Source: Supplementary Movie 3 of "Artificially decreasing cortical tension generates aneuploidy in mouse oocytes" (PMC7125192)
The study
The authors lower the tension of the cell cortex in mouse oocytes and test what this does during the first meiotic division. Their main tool is cVCA, a construct that forces Arp2/3-dependent branched actin nucleation at the cortex; oocytes expressing it are called extra-soft.

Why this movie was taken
It is part of a test of cytoplasmic activity, meaning the movement of the cytoplasm and its organelles, judged by tracking vesicles. Live oocytes were incubated in Nile Red, which labels the total pool of vesicles (bright spots, shown in grey), and filmed by high-frequency spinning-disk microscopy in meiosis I, 6 h 30 min after nuclear envelope breakdown. Top: control oocyte. Bottom: oocyte expressing cVCA. Images were taken every 500 ms for 5 min; only the first 75 frames (about 37 s) are shown. No clock is printed. Scale bar 10 µm. It is not stated whether this file is raw or processed (the tracking analysis used realigned, denoised images).

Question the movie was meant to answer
How do vesicles move in the cytoplasm of control and cVCA oocytes, and does their movement differ?

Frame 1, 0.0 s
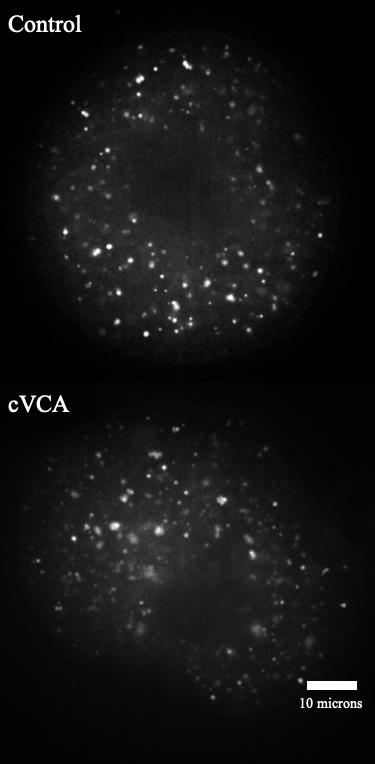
Each mouse oocyte is a large cell in meiosis I, 6.5 hours after its nuclear envelope broke down, when the spindle normally moves off-centre ahead of a very unequal division. Other work shows that its cytoplasm is kept in motion by an actin meshwork, built by formin-2 and Spire on Rab11a vesicles and driven by myosin V, so vesicles both organise this network and are carried by it. At the cortex, Arp2/3-branched actin displaces myosin II and lowers tension; cVCA exaggerates this softening. The experiment asks whether changing the cell's surface also changes the agitation inside it.

Nile Red partitions into lipid, so it reports many lipid-rich compartments, probably including lipid droplets, rather than one vesicle class. In the control, vesicles fill a broad ring around a central region, roughly 20–25 µm across, that holds almost none. The cVCA oocyte also has a vesicle-poor region, set off-centre, and its vesicles spread over a less regular area, with several gathered in clumps. These regions probably hold the spindle, which excludes large organelles, but neither spindle nor chromosomes are labelled. Clumping could reflect cVCA, variation between oocytes or the optical plane, and one still frame says nothing yet about motion.

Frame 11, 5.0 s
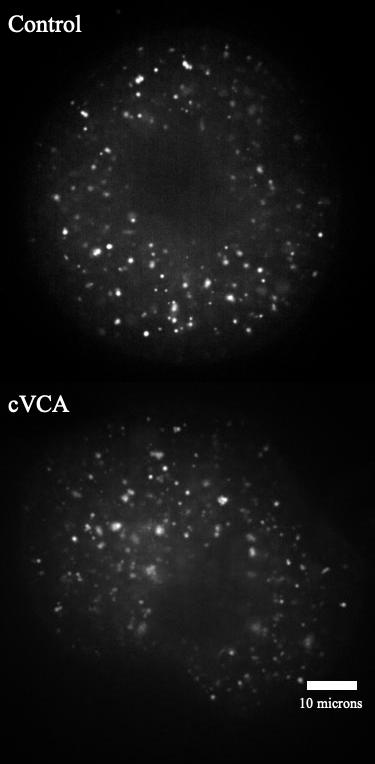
Over these 5 s the vesicles in both oocytes jostle locally instead of travelling: nearly every bright one can still be found within about half a micron of where it began. Such confinement fits organelles caged in a crowded cytoplasm and nudged by the actin–myosin V network. Thermal motion adds to it, and displacement alone cannot separate the two; in mouse oocytes elsewhere, disassembling actin cut the local motion of cortical granules about fourfold (PMC5187413).

Vesicles in the cVCA oocyte move further, typically 0.2 µm in 5 s against 0.1 µm in the control. Part of this is shared: vesicles on one side of its vesicle-poor region shift together by about 0.2 µm, which could be slow bulk flow, deformation of the soft cell or slight drift. The larger clumps keep their shape, so their members are probably attached or held in the same pocket of meshwork. A blurred group beside the vesicle-poor region sharpens into separate spots, most likely because vesicles moved into the focal plane. No bright vesicle crosses either vesicle-poor region, consistent with a stable excluding structure.

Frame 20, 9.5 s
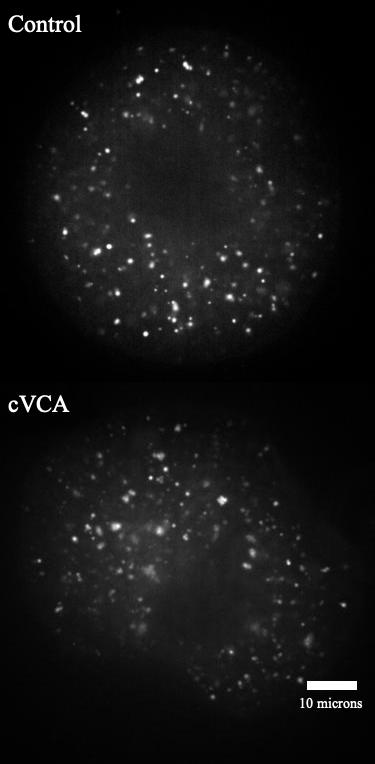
A vesicle in each oocyte breaks out of local jostling and makes a directed run. In the control, an elongated one travels about 4 µm along the edge of the vesicle-poor region from 5 s, keeping close to 1 µm/s until about 8.5 s and stopping by 9–9.5 s beside stationary vesicles. Its neighbours barely move, so bulk flow cannot explain it, and thermal diffusion would not give such a straight, steady path. A motor is probably pulling it. The speed is quick for myosin V and would suit dynein or kinesin on a microtubule near the presumed spindle, but neither track is labelled, and cortical granules in mouse oocytes move on actin without microtubules (PMC5187413). A second bright control vesicle leaves its place at about 8.5 s and has gone 1 µm by 9.5 s.

In the cVCA oocyte, a dim, blurred vesicle moves about 2.3 µm along the edge of the vesicle-poor region, fastest at roughly 0.8 µm/s after 8 s, and brightens as it comes up beside a bright one that hardly moves. It probably rises into focus while travelling. Long transport is therefore possible in the softened cell too; single events cannot rank overall activity.

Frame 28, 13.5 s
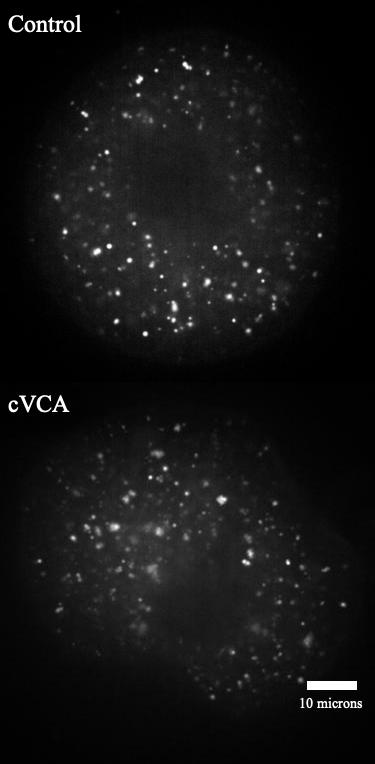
Directed runs now occur in both oocytes. In the control, the vesicle that had just set off travels a further 2.7 µm inward, toward the edge of the vesicle-poor region, at roughly 1 µm/s until 12 s, for about 3.7 µm in all. It then stays put, slipping back slightly. It looks stretched along its path in some frames, from blur during exposure or from pulling. A small neighbour near its stopping point hardly moves, which again argues for a motor on a local track rather than bulk flow. Stopping at the rim suggests the track ended, the motor let go, or the excluding structure blocked it; the movie cannot say which. The vesicle left by the first run stays parked to within half a micron, so such transport seems to come in bursts between confinement.

In the cVCA oocyte, a small vesicle leaves a group near the vesicle-poor region at about 11 s and covers 2.9 µm toward that region's edge by 13.5 s, at about 1.1 µm/s. A member of the same group follows for just over 1 µm and stops, as if drawn along the same track or by the same yielding mesh. The vesicle that arrived beside the bright one edges about 0.8 µm further. Run speeds are thus similar in the two cells, though these events are too few to compare how often they occur.

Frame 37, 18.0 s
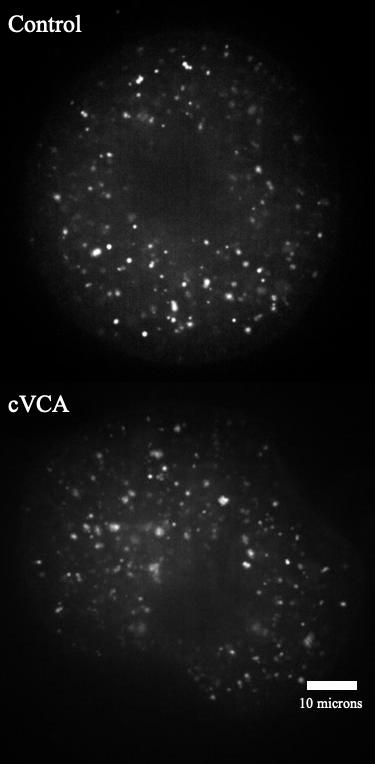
Both vesicles that ran earlier in the control move again, so individual vesicles alternate between holding and travelling. The one parked after the second run holds nearly still until 15 s, shifts about 1.3 µm by 16 s, then creeps to roughly 2.4 µm from its start by 18 s. A motor re-engaging, or a sudden opening in the actin mesh, could produce this step. The vesicle dims during it and sharpens again by 18 s, so it probably also moved in depth.

The vesicle left by the first run, now one of a close pair, slides about 1 µm further along the rim between 13.5 and 16 s and then fades, probably out of focus, while its partner barely moves. Such independent motion argues that forces act on individual vesicles rather than through a shared flow.

In the cVCA oocyte, the vesicle that ran inward stops at about 14 s and then slips back by roughly half a micron up to 18 s. A partial return fits an elastic mesh relaxing once a motor lets go, or a tether pulling back, although drift of the cell could contribute. Most other vesicles and clumps shift by only a few tenths of a micron, and no new long run appears.

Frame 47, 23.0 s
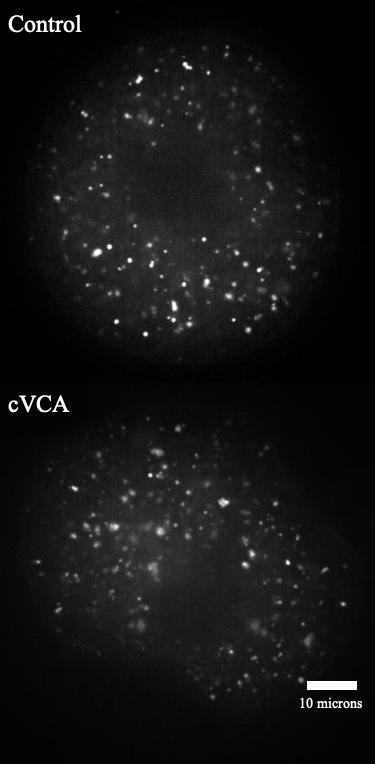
Transport in the control oocyte takes the form of short steps followed by holds. The vesicle that has been hopping along the rim of the vesicle-poor region moves another 0.8 µm by 19.5 s, then stays put to 23 s while nearby vesicles scarcely move. On another part of the rim, a second bright vesicle steps about 1 µm at 20–22 s and gives back part of it. A brief motor engagement or a give in the surrounding actin mesh could explain both. A small vesicle brightens in place just inside the opposite rim from about 18.5 s, most likely rising into focus; the exclusion is therefore probably not absolute at its edge.

In the cVCA oocyte, the small vesicle that ran earlier sets off again after a hold of about 7 s: it moves roughly 1.5 µm along the edge of the vesicle-poor region between 21 and 22.5 s, fading as it goes, and is lost by 23 s, probably out of focus. Run, hold and run again is thus seen in both cells. A dim vesicle in the outer cytoplasm sharpens progressively while shifting about 1 µm, so vesicles also move in depth, which this single plane underreports. The large clumps persist, consistent with their members being held together.

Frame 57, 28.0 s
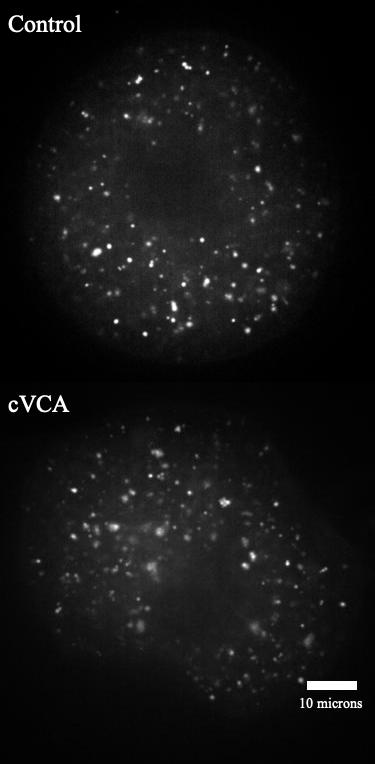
A third control vesicle makes a directed run. The brighter member of a close pair on the rim of the vesicle-poor region moves about 1.9 µm inward between 23 and 25.5 s, at roughly 0.8 µm/s, leaving its partner almost where it was. It fades as it goes and persists only as a faint blur near its end point, so it probably travelled in depth as well, along the surface of the excluding structure or slightly into it. The small vesicle just inside the rim elsewhere remains there, so it was not a brief flicker and supports a boundary that is not absolute.

In the cVCA oocyte, the upper member of the bright pair beside the vesicle-poor region shifts about 1 µm by 25.5 s, then gives back roughly half of it by 28 s, while its partner barely moves. Such a displacement and partial return would fit a pull on a vesicle held in an elastic mesh, although a turning, elongated vesicle could look similar. The large clump nearby keeps its lobed outline, so its members probably remain bound together. No long run appears in this cell during these 5 s, which shows how intermittent such transport is.

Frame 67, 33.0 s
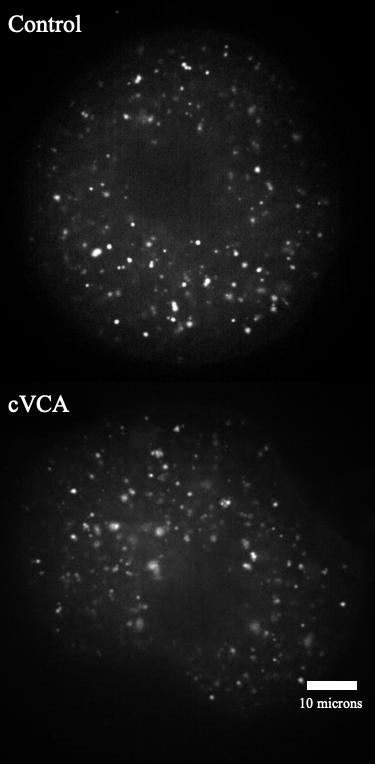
The control oocyte shows its hold-and-step transport again. The vesicle that has been hopping along the rim of the vesicle-poor region stays put until about 31.5 s, dims at 32 s, then reappears bright about 1 µm further along the rim by 33 s, while its neighbours scarcely move. The vesicle left behind by the latest run also moves, about 1.3 µm inward between 28 and 30.5 s, in the direction its former partner took. Both steps are local rather than carried by flow. A motor that briefly engaged, or a cage in the actin mesh that gave way, could produce them; two vesicles leaving one site the same way hints at a shared track.

The cVCA oocyte changes mostly in brightness. An outer vesicle fades from about 30 s with little sideways shift, and a spot in a small group sharpens, probably as each moves in depth. The lobed clump dims but keeps its outline, so its members still seem bound together. Its vesicles nevertheless keep shifting more than the control's in a typical 5 s, as they did at the start; only trajectories from many oocytes could show whether that comes from cVCA.

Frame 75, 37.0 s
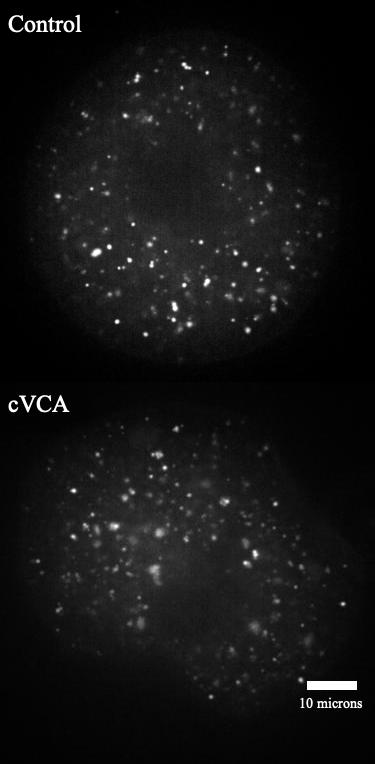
Confined jostling punctuated by small shifts persists in both oocytes to the end of the clip. In the control, the vesicle that has hopped along the rim of the vesicle-poor region now creeps back the way it came, by about 0.6 µm between 33 and 37 s, while neighbours barely move. A motor letting go while a stretched mesh recoils, or a brief reversal, could produce this.

In the cVCA oocyte, a large diffuse clump beside the vesicle-poor region changes form from about 34.5 s: its brighter end dims a little and shifts roughly 0.7 µm by 37 s, as its trailing lobe lengthens and becomes clearer. Its members therefore probably form a loose, deformable aggregate, though tilting in depth would look similar. The two bright vesicles across the vesicle-poor region also shift together by up to half a micron, in the opposite direction to the clump, so deformation of the surrounding cytoplasm could contribute.

Both vesicle-poor regions persist. Over 37 s, long runs near 1 µm/s appeared in both cells: three vesicles in the control and two in the cVCA oocyte. Typical short-term displacement was about twice as large in cVCA, partly because neighbours shifted together. Each condition is one oocyte in one plane, so neither similarity of the runs nor the larger jostling can yet be credited to cVCA.

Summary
Mouse oocytes in meiosis I keep organelles mobile. Other work attributes much of this agitation to actin nucleated by formin-2 and Spire on Rab11a vesicles and driven by myosin V (PMC7054987, PMC5187413). Here Nile Red vesicles in both oocytes surrounded a vesicle-poor region, probably the spindle territory, and mostly jostled within about half a micron, as expected for organelles caged in a crowded mesh.

In the control, three vesicles made directed runs near 1 µm/s: about 4 µm at 5–9 s, 3.7 µm at 8.5–12 s, and 1.9 µm at 23–25.5 s. The second vesicle then hopped on along the rim at 15–19.5 and 31.5–33 s, and crept back after 33 s. Neighbours barely moved, so the forces were probably local, such as motors or a yielding mesh.

In the cVCA oocyte, one vesicle moved about 3 µm at 4.5–10 s while rising into focus. Another ran over 3 µm at 11–14 s near 1.1 µm/s, held, and moved 1.5 µm more at 21–22.5 s. Other vesicles jostled and changed depth, and a clump deformed from 34.5 s.

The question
This movie answers partly. It shows that vesicles move the same way in both oocytes: confinement dominates, broken by rare runs of similar speed. Their amounts of motion do differ in this clip. Over 5 s a vesicle typically shifted 0.1 µm in the control and 0.2 µm in cVCA, and vesicles of matched brightness still differed after the local shared motion was removed (about 0.09 against 0.15 µm). Much of the excess may be slow deformation or drift, because the gap between vesicles less than 3 µm apart changed only about 1.3 times as much in cVCA. The movie cannot assign the difference to cVCA. It holds one oocyte per condition, one plane and 37 s of the 5 min, and realignment may have altered bulk motion. In a separate transmitted-light pair from this study, the cytoplasmic texture changed less in the cVCA oocyte than in its control, the reverse order. Trajectories from many oocytes are needed.

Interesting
1. The long runs in both oocytes, and most control steps, occurred near the rim of the vesicle-poor region. Control vesicles at the rim also shifted about twice as far in 10 s as outer ones. Microtubules or a local actin structure there might carry vesicles. Confidence is moderate, because rim vesicles are few. Test: label microtubules, actin and vesicles together, and acutely inhibit dynein, kinesins or myosin V.

2. After a run or step, vesicles in both cells sometimes slid back by about half a micron. An elastic mesh recoiling when a motor detaches might explain it. Confidence is low to moderate, since drift and depth changes add error. Test: track in three dimensions with and without actin depolymerisation.

3. The cVCA oocyte has an irregular, indented outline, clumped vesicles and more shared motion. A soft cortex might let the cell deform and carry its cytoplasm along. In another movie of this study a different cVCA oocyte is also dented, with its chromosomes in the organelle-poor region. The outline is clear; the link from shape to motion is uncertain. Test: image membrane and vesicles through the whole volume in many oocytes.

